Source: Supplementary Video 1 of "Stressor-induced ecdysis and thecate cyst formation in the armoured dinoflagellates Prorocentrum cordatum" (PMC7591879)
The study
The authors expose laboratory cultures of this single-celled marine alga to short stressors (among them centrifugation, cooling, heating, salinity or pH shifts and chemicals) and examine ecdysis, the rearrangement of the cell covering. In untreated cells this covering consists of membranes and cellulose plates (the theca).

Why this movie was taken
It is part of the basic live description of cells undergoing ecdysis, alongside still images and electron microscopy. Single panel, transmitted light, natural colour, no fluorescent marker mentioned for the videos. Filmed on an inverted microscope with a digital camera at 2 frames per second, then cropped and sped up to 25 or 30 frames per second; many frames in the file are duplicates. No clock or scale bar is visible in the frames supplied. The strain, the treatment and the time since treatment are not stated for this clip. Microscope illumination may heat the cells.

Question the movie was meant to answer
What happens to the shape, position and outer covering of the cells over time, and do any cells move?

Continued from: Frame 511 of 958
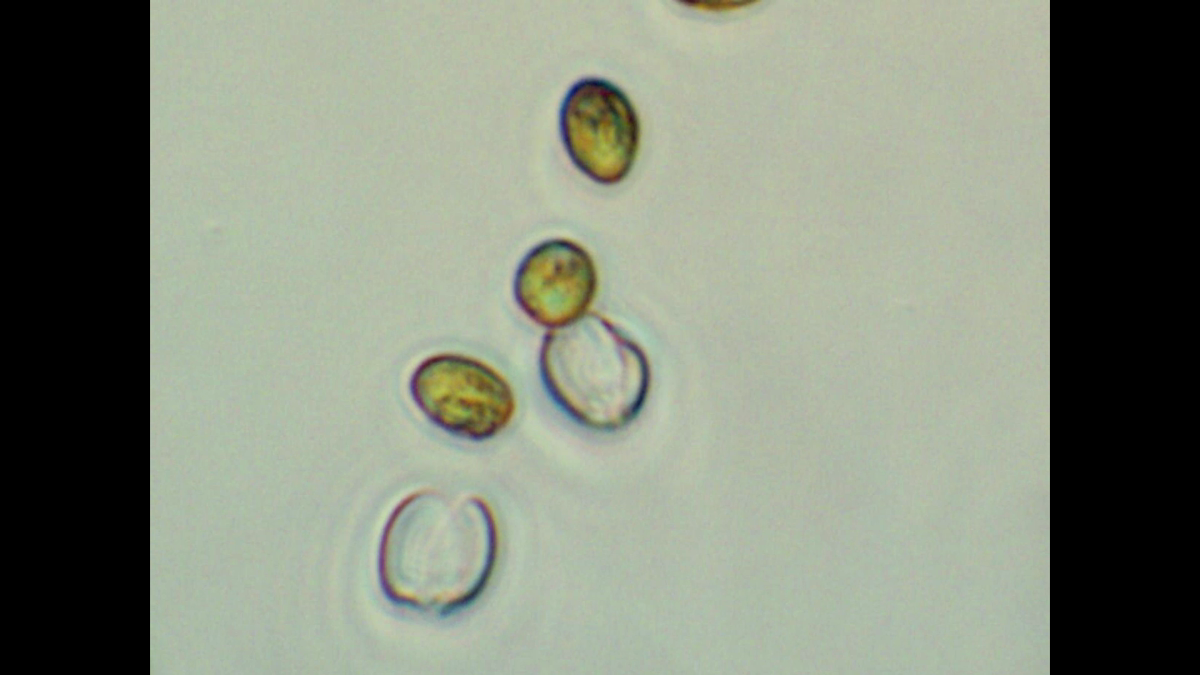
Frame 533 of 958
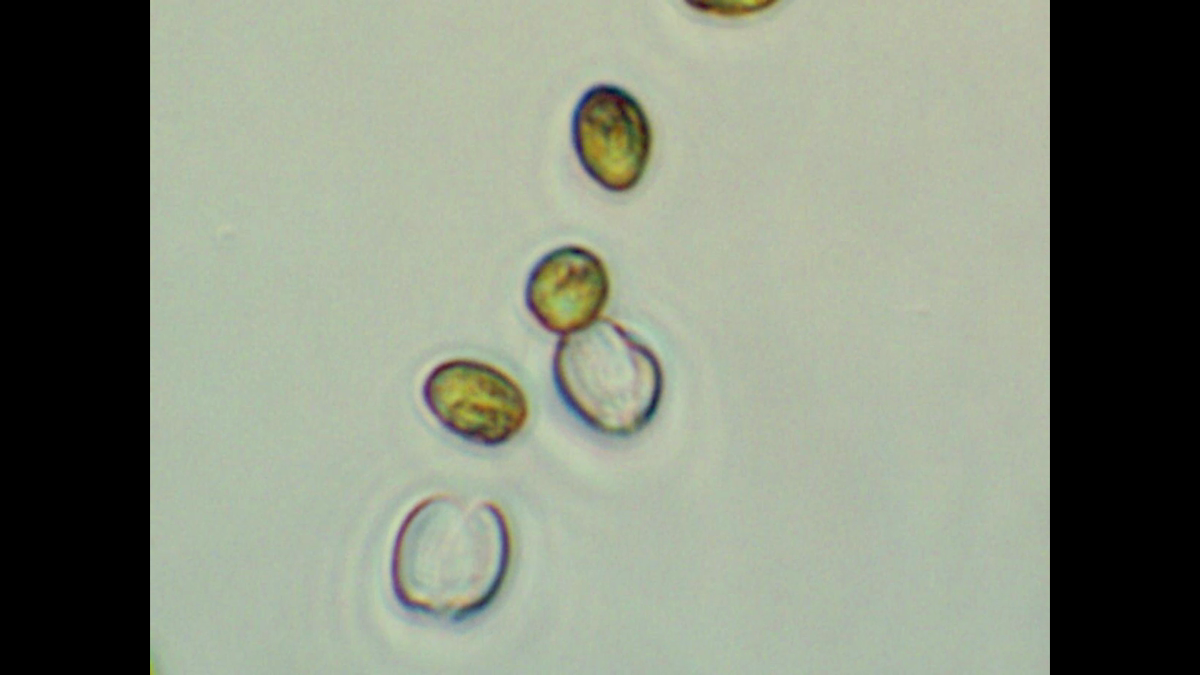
The farther free cell twitches on its own and then settles back. Early in the interval it steps about a tenth of its length against the shared drift, tilting slightly and leaving a brief double outline, then swings back to almost its old position and orientation among its neighbours. The emerging cell, the nearer free cell and both thecae only creep along together, so a local current now explains such jerks less well. Weak or intermittent flagellar beating is more likely, though no flagella are resolved. The return could mean a reversed stroke, or a springy contact with the glass that holds the cell back; either would fit a cell that moves but does not swim away.

Exit makes no progress. The emerging cell stays round and touches the rim of its empty theca at the same place and angle, and the two travel as one, consistent with a lasting attachment.

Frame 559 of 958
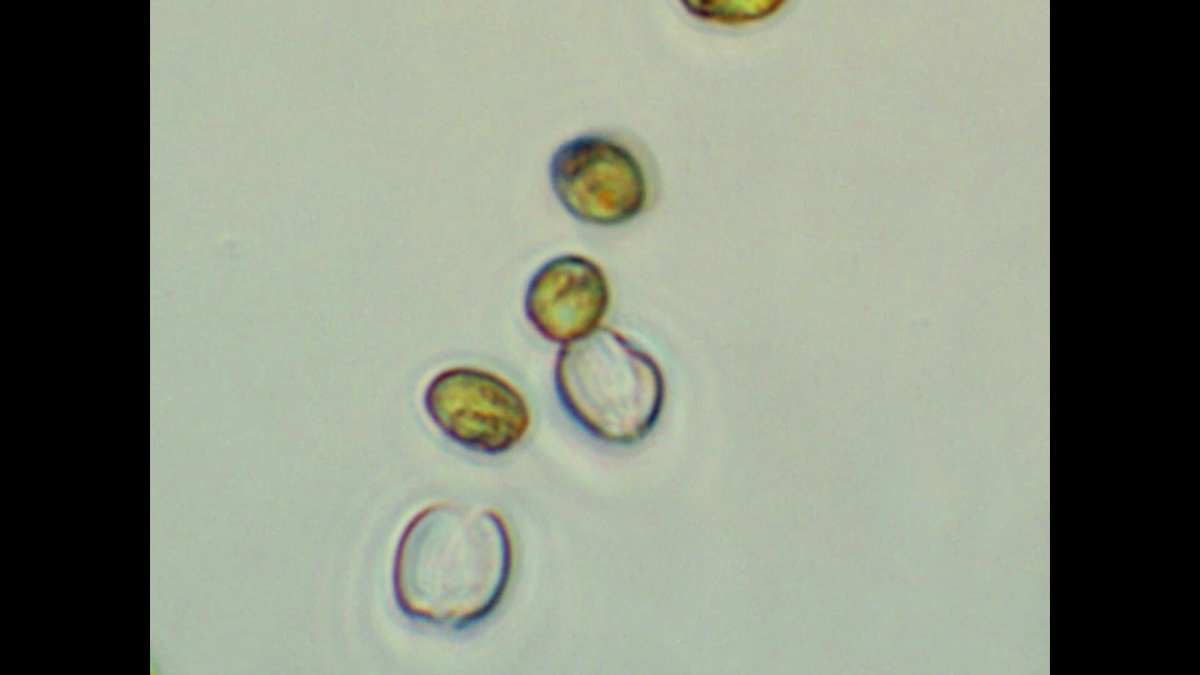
The farther free cell breaks from rest and moves under its own power, its strongest evidence yet for working flagella. For most of the interval it only creeps with the others; late on, it steps about a quarter of its length toward the emerging cell, then veers sideways by about a fifth in a second step. Its long axis swings round and its outline shortens to nearly round, while the dark contents keep to the same end of the body, so the cell is probably rolling and tilting out of the focal plane rather than remodelling its covering. Pale outlines mark the positions it has just left.

Its neighbours, including another pigmented cell at the field's edge, show only the shared drift, which argues against a current. The turning path and the lack of return so far make a simple springy recoil from the glass less likely, though irregular beating against a loose contact remains possible.

The emerging cell stays round and attached at its theca's rim, undisturbed by the approach.

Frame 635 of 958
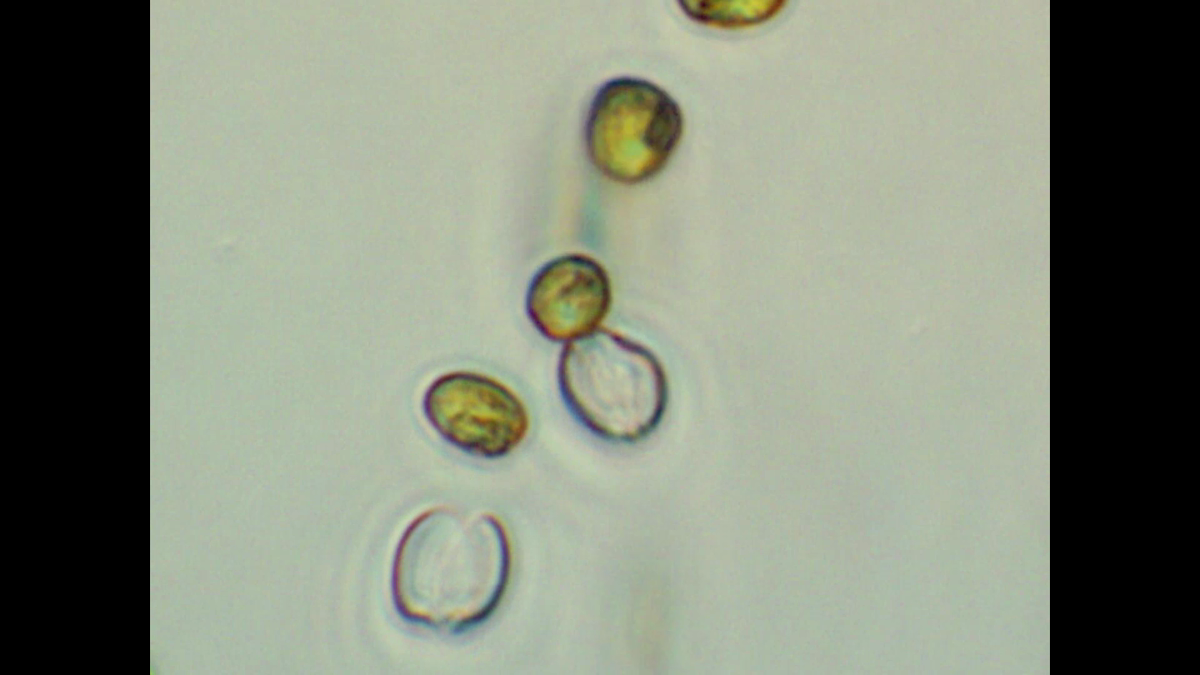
The farther free cell keeps moving under its own power but shuttles instead of swimming away, as weak or irregular flagellar beating would produce. It moves away from the emerging pair, pauses, then lunges nearly half its length back toward the pair, lying crosswise as near as it began. It next crosses sideways by about half its length in one recorded step and moves away again, ending a little over half its length from its start while its neighbours merely creep. Repeated changes of direction fit beating better than one elastic recoil, but do not rule out a loose hold on the glass.

Its outline changes from a narrow, tapered oval to a broad, rounded face of similar length, so a flattened body is probably rolling about its long axis, bringing the dark contents to one side. Its three unequal dimensions, about 1 to 0.9 to 0.7, suit the laterally compressed form of armoured P. cordatum; the emerged cell, in contrast, is round. This cell may therefore still wear its theca. The brief double outlines do not persist, so they give no evidence of a separating covering.

A defocused streak between this cell and the emerging one, with another beyond the pair, probably marks a fast swimmer passing. The emerging cell stays attached at its rim.

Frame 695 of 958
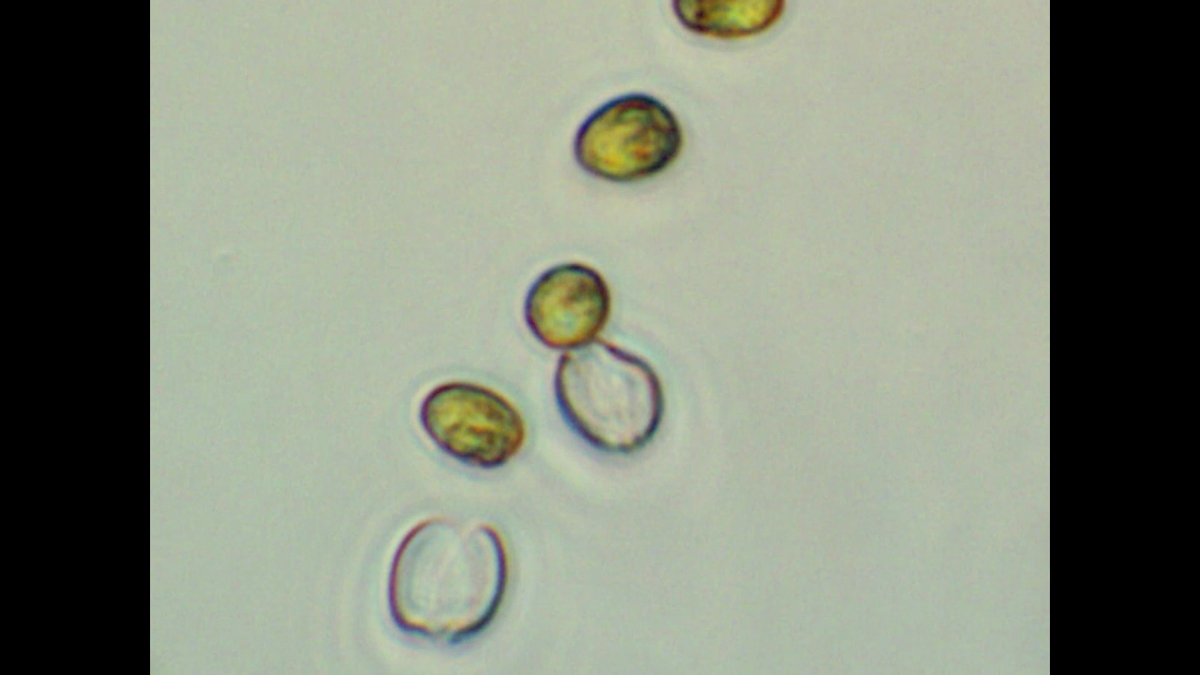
The farther free cell stays active but spends its motion turning in place, so whatever drives it still gives no net swimming. It slowly rolls from its broad, rounded face back to a narrower, tapered oval, and the dark contents lose their sharp outline as they turn out of view. This reversal at nearly constant length supports rolling of a flattened body over remodelling of its covering. In the second half it steps about a seventh of its length toward the emerging pair and then swings most of the way back. It has made several such out-and-back movements, which fits weak, reversing flagellar beating or a springy hold on the glass. Its neighbours only drift together, so a current is unlikely.

The streak seen earlier resolves briefly into a defocused, ringed disc beside this cell and then disappears, supporting a fast swimmer outside the focal plane.

The emerging cell remains round and fixed to the theca's rim at the same angle, so its attachment outlasts the passing swimmer.

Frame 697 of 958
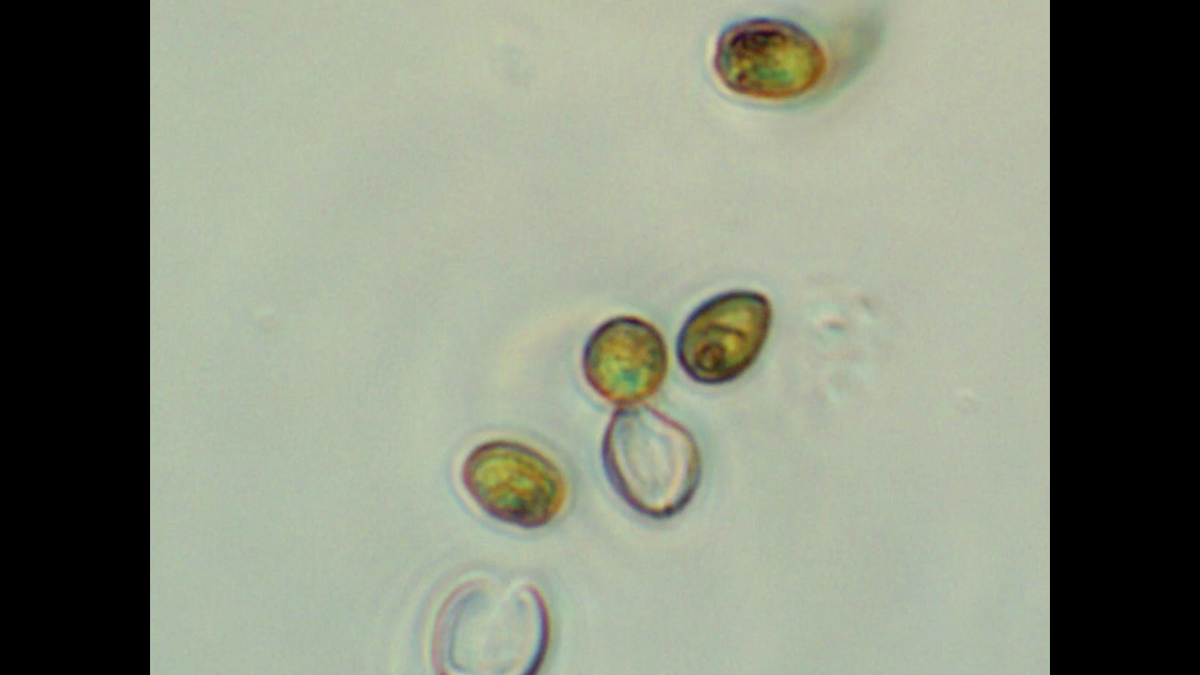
The farther free cell has probably travelled to the emerging cell's side, but the journey itself is missing. Within one recorded step, both thecae, the nearer free cell and the cell at the field's edge jump the same way by roughly half a body length, with altered focus. That indicates a stage shift or a cut in the recording, so elapsed time and speed are unknown.

Relative to these neighbours, the farther cell has gone well over a body length, its largest net displacement so far. Weak flagellar propulsion is the likeliest cause, and a firm hold on the glass becomes less plausible, although replacement by a similar cell cannot be excluded. It now shows a pointed end and a sharp, dark round body beside curved bands, possibly an accumulation body or vacuole among plastids, seen from a new side.

The emerging cell stays round and joined to its theca's mouth. The pair has turned slightly and the theca looks narrower, which fits rolling of a rigid, flattened shell. The tether evidently survived the gap.

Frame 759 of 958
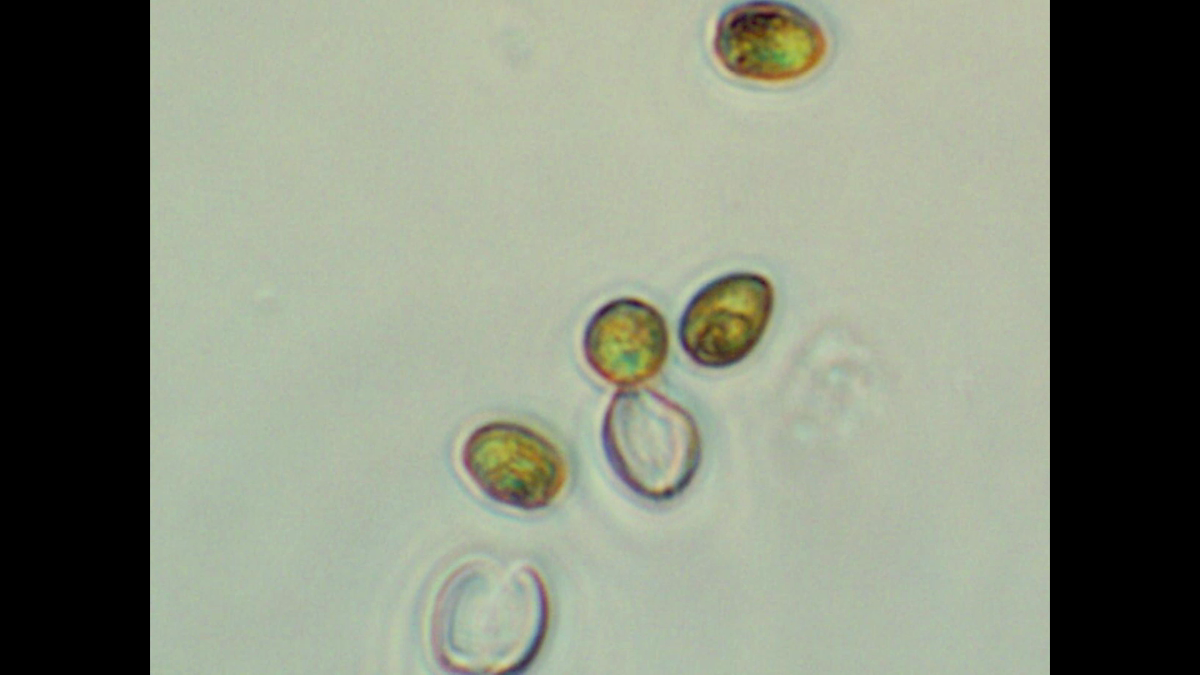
The cells are now at rest, and ecdysis remains paused with the emerged cell still joined to the mouth of its theca. All the cells and both thecae drift the same way, by about a fifth of a body length. Because the dead shells keep pace, this is stage or medium drift, not swimming. The emerged cell keeps its round outline, its contents and its angle to the rim, so nothing here shows it pulling against the probable tether.

The formerly active free cell keeps its pointed outline and its place beside the emerged one, with no twitch or spin. Its movement is therefore intermittent, perhaps because its flagella are idle or it is resting lightly on the glass. The dark round body inside it gradually loses its sharp edge while neighbouring cells stay sharp, so a slight roll is likelier than a change in the cell's contents.

Faint blurred shadows beside the edge cell and near the pair fade early, probably from passing swimmers out of focus; the resting cells do not respond.

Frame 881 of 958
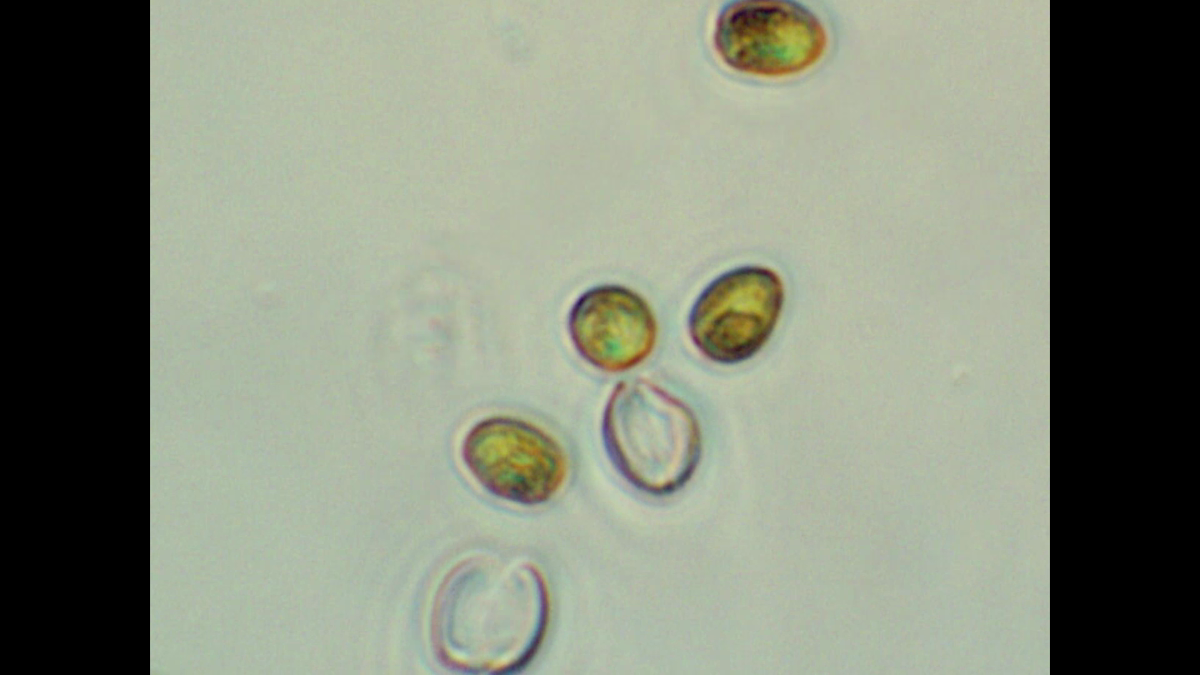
The emerged cell finally parts from its theca, completing the visible exit. It keeps touching the rim at first, then before mid-interval shifts outward and sideways by about a fifth of its diameter over a few recorded steps, leaving clear medium between cell and shell. The theca only drifts with its neighbours and keeps its outline, so the contact gave way with no visible tug. The cell's contents shift as it goes, so it probably rolls slightly. It then stays beside the mouth without swimming off; a strand too thin to resolve could still link them. Weak flagellar motion may have broken the contact. A defocused, nearly colourless body that had lain beside the group also starts to move at just this moment, passes by the theca and goes round the nearer free cell, so it could have nudged the cell; it lacks the plastid pigment that even blurred Prorocentrum swimmers show.

Earlier, the free cell beside the emerged one darts away by over half its length and swings most of the way back, ending slightly farther off. Its rest was therefore only a pause. This out-and-back movement again fits irregular beating or an elastic hold on the glass, since its neighbours barely move. Blurred pigmented cells cross the field twice, so normal swimming continues around the resting cells.

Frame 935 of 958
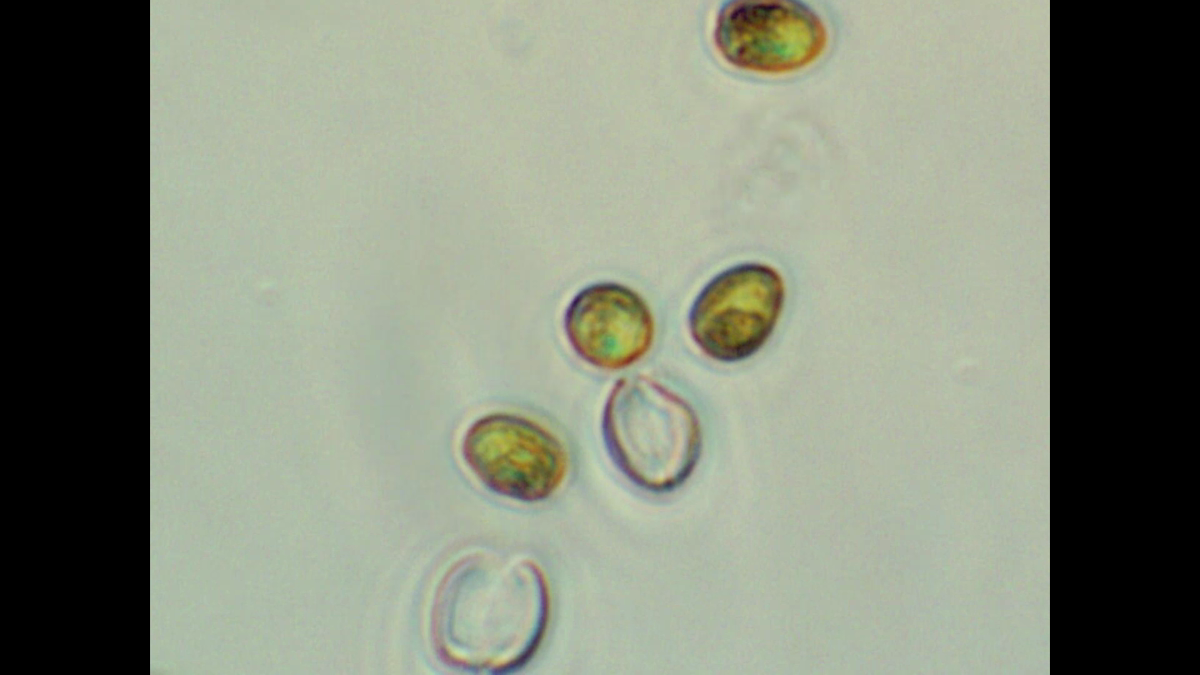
Ecdysis makes no further visible progress. The emerged cell rests just outside its theca's mouth, with almost the same narrow gap and rounded outline, and has not swum off or changed the shape of its new boundary. Lingering there does not require a tether: cell and shell share nearly the same very slight drift as their neighbours, so little is acting to separate them. The cell may still be rebuilding its surface or not yet beating its flagella effectively, but neither process can be seen here.

The formerly darting free cell also rests, and the dark body inside it only loses some of its sharp edge, as a slight roll or focus change would produce.

Meanwhile the nearly colourless, defocused body travels on in an arc around the emerged cell, ending between the free cell and the edge cell. Its curved path and uneven pace, with one step of more than a body length while everything else is still, mean that it swims or is being carried by something that does. Without visible plastid pigment it is unlikely to be an ordinary Prorocentrum cell; another, colourless organism, or an empty shell or mucus towed by a swimmer, are guesses. The resting cells do not visibly respond to its passage.

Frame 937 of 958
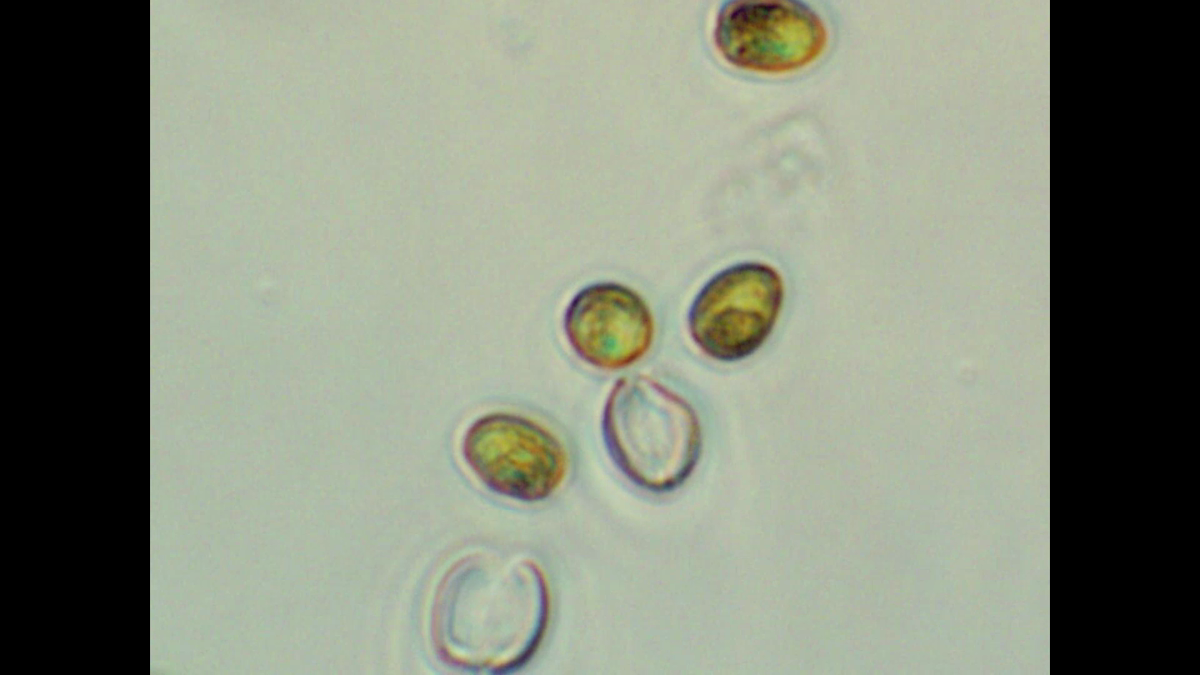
The emerged cell and its neighbours stay at rest over this very short interval, and the only activity is outside their focal plane. The nearly colourless, defocused body between the formerly darting cell and the edge cell stretches from a compact blur into a longer, lobed shape. A body turning or shifting slightly would do this, and so would two overlapping successive positions, so the elongation is not evidence that anything changes form or sheds a covering.

A much broader, fainter shadow on the other side of the emerged cell disappears within one recorded step. It is probably a swimmer farther out of focus, and a separate object from the first, because the two are seen at the same moment and differ in blur.

The emerged cell keeps its round outline and narrow gap from the theca, so its inactivity contrasts with the movement around it.

